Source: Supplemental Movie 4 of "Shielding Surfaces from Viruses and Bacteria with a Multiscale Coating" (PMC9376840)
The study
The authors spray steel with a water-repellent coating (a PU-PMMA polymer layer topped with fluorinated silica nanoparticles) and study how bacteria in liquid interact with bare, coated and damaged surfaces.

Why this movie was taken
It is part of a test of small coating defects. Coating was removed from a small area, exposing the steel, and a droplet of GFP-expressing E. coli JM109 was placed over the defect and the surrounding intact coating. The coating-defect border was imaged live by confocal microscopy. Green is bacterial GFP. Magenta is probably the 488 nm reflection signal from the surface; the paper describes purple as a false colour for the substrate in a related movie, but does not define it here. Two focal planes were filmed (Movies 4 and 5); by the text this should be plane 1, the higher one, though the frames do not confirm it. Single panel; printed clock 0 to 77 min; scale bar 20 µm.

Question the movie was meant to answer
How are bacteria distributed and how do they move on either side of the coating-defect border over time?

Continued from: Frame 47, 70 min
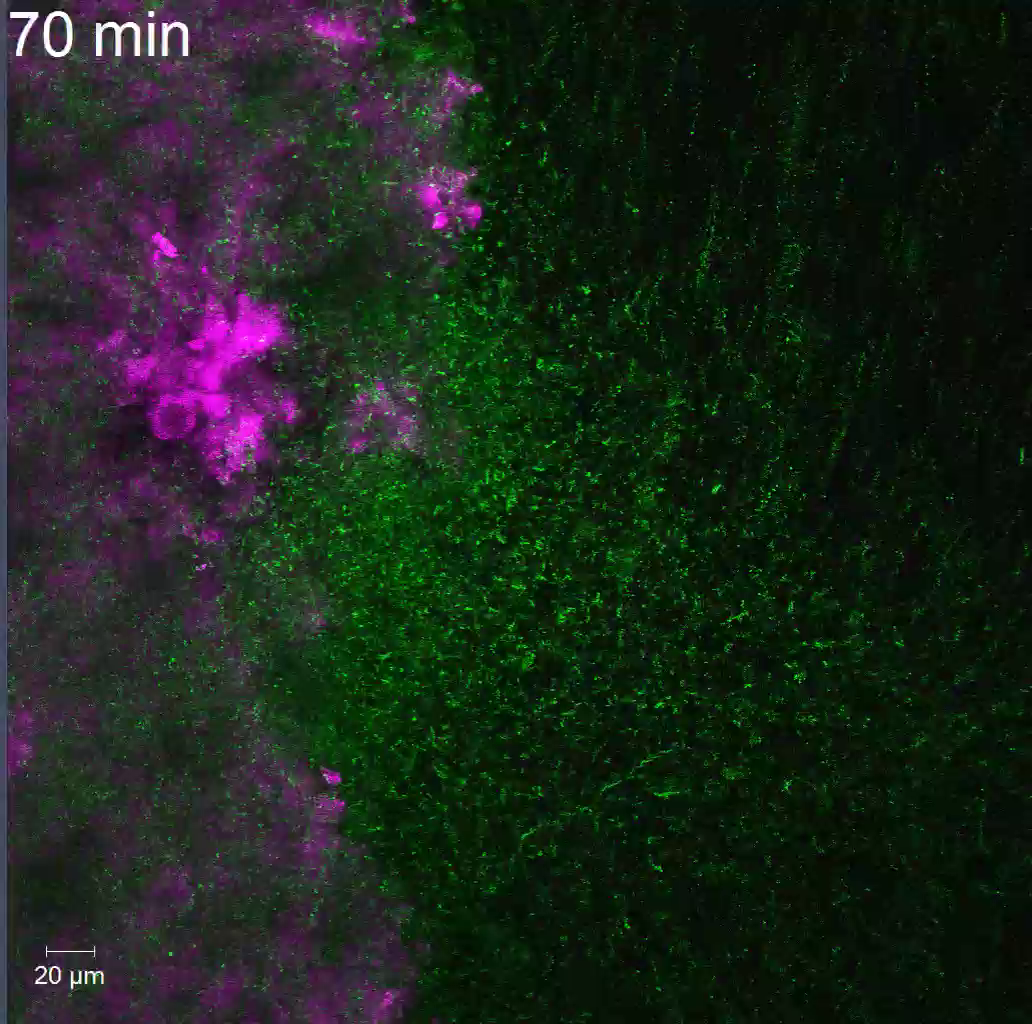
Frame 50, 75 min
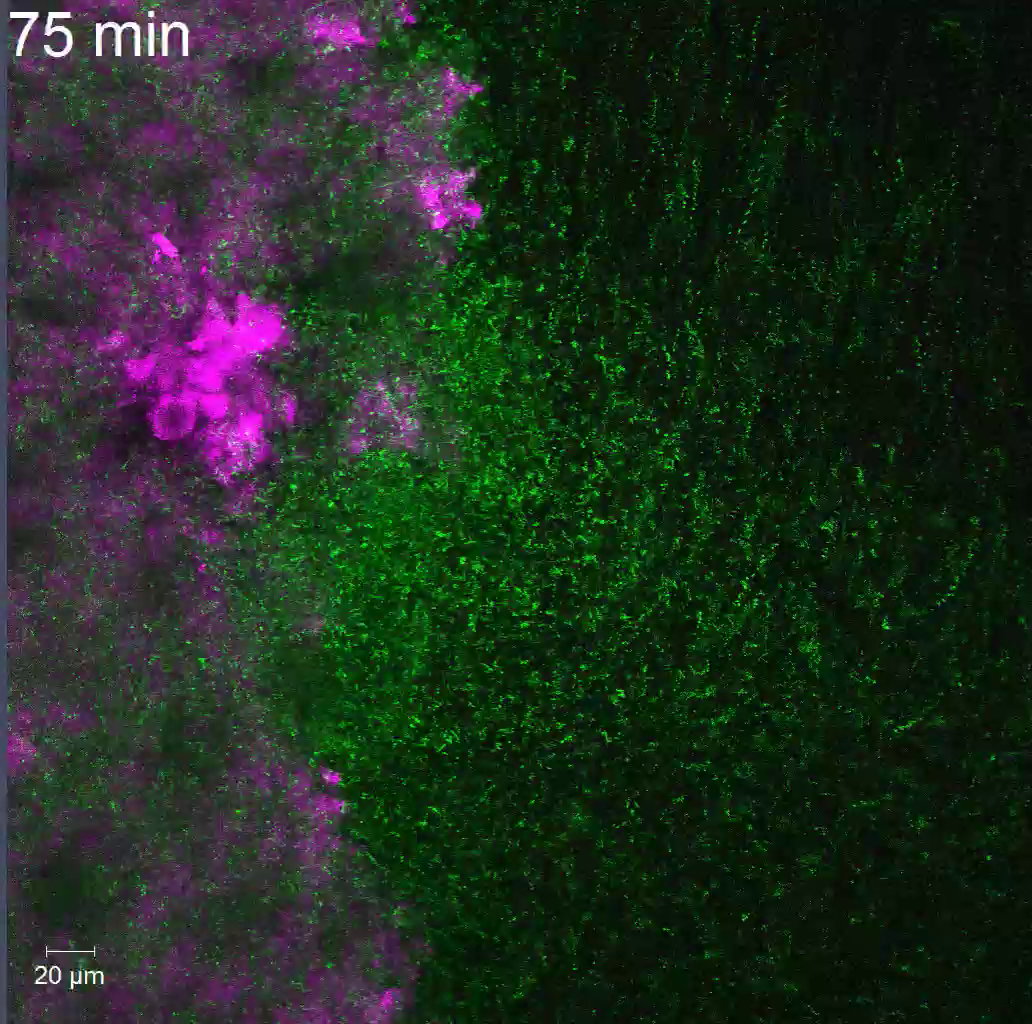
The liquid carrying the bacteria over the defect keeps switching between two flow patterns. Trails that were nearly border-parallel in the upper defect at 70 min fan out from the edge at 72 min, tilting opposite ways in the upper and lower parts, then return close to border-parallel there by 75 min. The fan is therefore recurrent, and the headings also turned every few minutes between 0 and 12 min, so changeable flow has probably been present throughout. Pulsed convection, disturbance from repeated focusing, or small movements of the liquid–air interface at the coating could drive it. In a photothermal superhydrophobic system, heating by 488 nm light drove surface-tension flow along trapped air (PMC8397335), but nothing here shows heating. The flow may also change between frames.

Beside the edge, bacteria stay dense and appear mainly as short rods through both switches, consistent with slower liquid there. GFP beside the edge has risen to about four times its 0 min level, together with brighter reflection from the aggregate. GFP also persists over the reflective patch and the aggregate's lower tip. That is compatible with wetting and with retention of some cells, but individual cells cannot be followed and replacement by new arrivals would look the same. No compact cluster has formed, and the coating edge holds its position.

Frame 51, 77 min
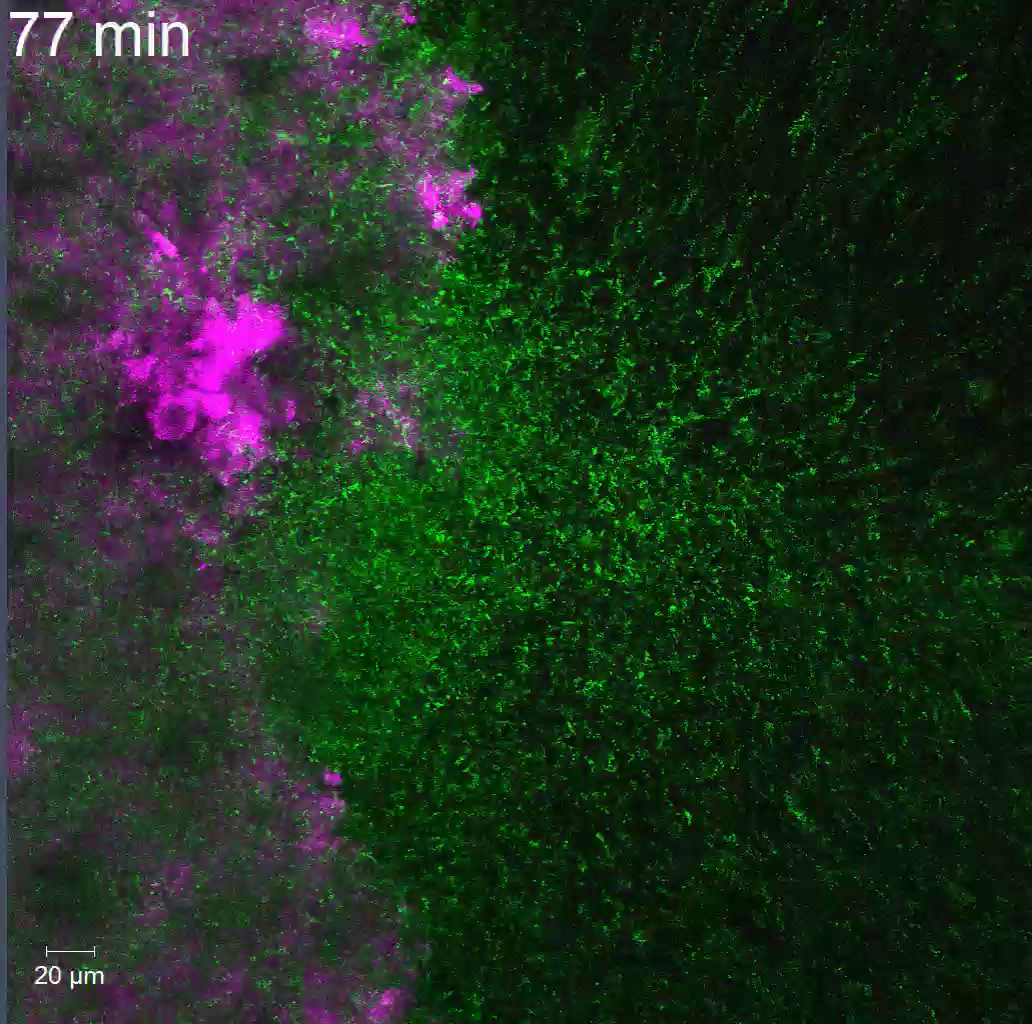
The liquid over the defect switches back to its fan-like pattern, carrying the bacteria with it. Distant trails tilt opposite ways in the upper and lower parts of the defect and run nearly perpendicular to the border between them. This fan has now appeared at 68, 72 and 77 min, with border-parallel drift in the upper defect at 70 and 75 min. Because the pattern alternates with every new image, the real pulses may be faster than the movie samples, so their period is unknown.

Near the edge, bacteria remain mostly short rods, and the bright zone reaches farther into the defect: GFP falls to half its peak about 150 µm out, against about 60 µm at 0 min. Over 77 min GFP has risen some fourfold beside the edge, sixfold far out and under threefold over the coating. The rise up to 56 min came without brighter reflection from the aggregate, so it probably reflects more bacterial signal, through growth, evaporation or accumulation. The second doubling, in the last 21 min, came with brighter reflection and would need about the fastest E. coli growth, so transport, focus or detection probably adds to it.

Over 77 min, bacteria stay concentrated at the broken edge, but form no visible compact cluster. Cells persist over the reflective patch without proving attachment. At this plane, transport and probably slower flow near the border shape their distribution more clearly than surface colonisation does.

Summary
GFP-expressing E. coli live here in a droplet spanning intact water-repellent coating, which probably holds trapped air, and exposed steel, which liquid can wet. Moving liquid carries many cells over the defect, and its heading changes every few minutes: shared trails run along the border at 0 min, nearly perpendicular at 2 and 7 min, in a converging pattern at 5 min, and along the border at 12 min. Fresh views are then rare, because compression repeats old images of the distant defect at 14–28 min and largely at 40–58 min. Drift is oblique at 30 min, lies along the border at 37 and 61 min, and shows a spreading fan at 68, 72 and 77 min. Cells are densest in a band straddling the broken edge, mainly as short rods, probably in slower liquid. The reflecting layer advances about 13 µm at the lower recess by 9 min, retreats about 17 µm between 35 and 37 min, and later becomes patchier, compatible with a changing liquid–air interface. GFP rises some fourfold beside the edge and spreads outward by 77 min; its cause is unresolved. No compact cluster forms.

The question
The movie answers this partly. Bacteria occur on both sides, concentrated at the edge and thinning with distance; 0, 61 and 77 min show this best. The coating is not sparse at the start, carrying more cells than the far defect; by 77 min the populated zone has widened into the defect, and distinct rods are fewer deep over the coating than in most of the defect, partly because smearing hides them. Shared trails far into the defect (0, 2, 12, 68 and 77 min) indicate drift, whereas short rods near the edge suggest slower movement. Cells lie over the coating's border pieces both at 0 min and after 65 min, so this overlap is not new. The movie cannot establish speed, swimming or attachment: frames are minutes apart, individual cells cannot be followed, compression hides or repeats cells (21, 56 min), and the steel probably lies below this plane.

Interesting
1. Bacteria persistently crowd the broken edge. Slow liquid could retain them; swimming toward oxygen from trapped air is less likely, as JM109 was used as a poorly motile control elsewhere (PMC8755817). The pattern is fairly certain, its cause is not. Compare non-motile strains and passive beads with a well-motile strain, with and without oxygen in the gas.

2. The liquid switches flow pattern repeatedly, both in the first 12 min and after 65 min. This could periodically deliver cells to the border and sweep them away. I am fairly confident of the switching, but not its period or cause. Film tracer beads at many frames per second, with evaporation blocked, illumination reduced or focusing halted in turn.

3. GFP doubles by 56 min while the aggregate's reflection stays constant, then doubles again as that reflection brightens. A rise also seems to occur in the lower plane (Movie 5). More cells at both heights, by growth or evaporation, is plausible for the first part; focus or detection may add to the second. Confidence is moderate for the rise and low for its cause. Record constant-brightness beads, droplet volume and z-stacks, and rinse at successive times to count retained cells.

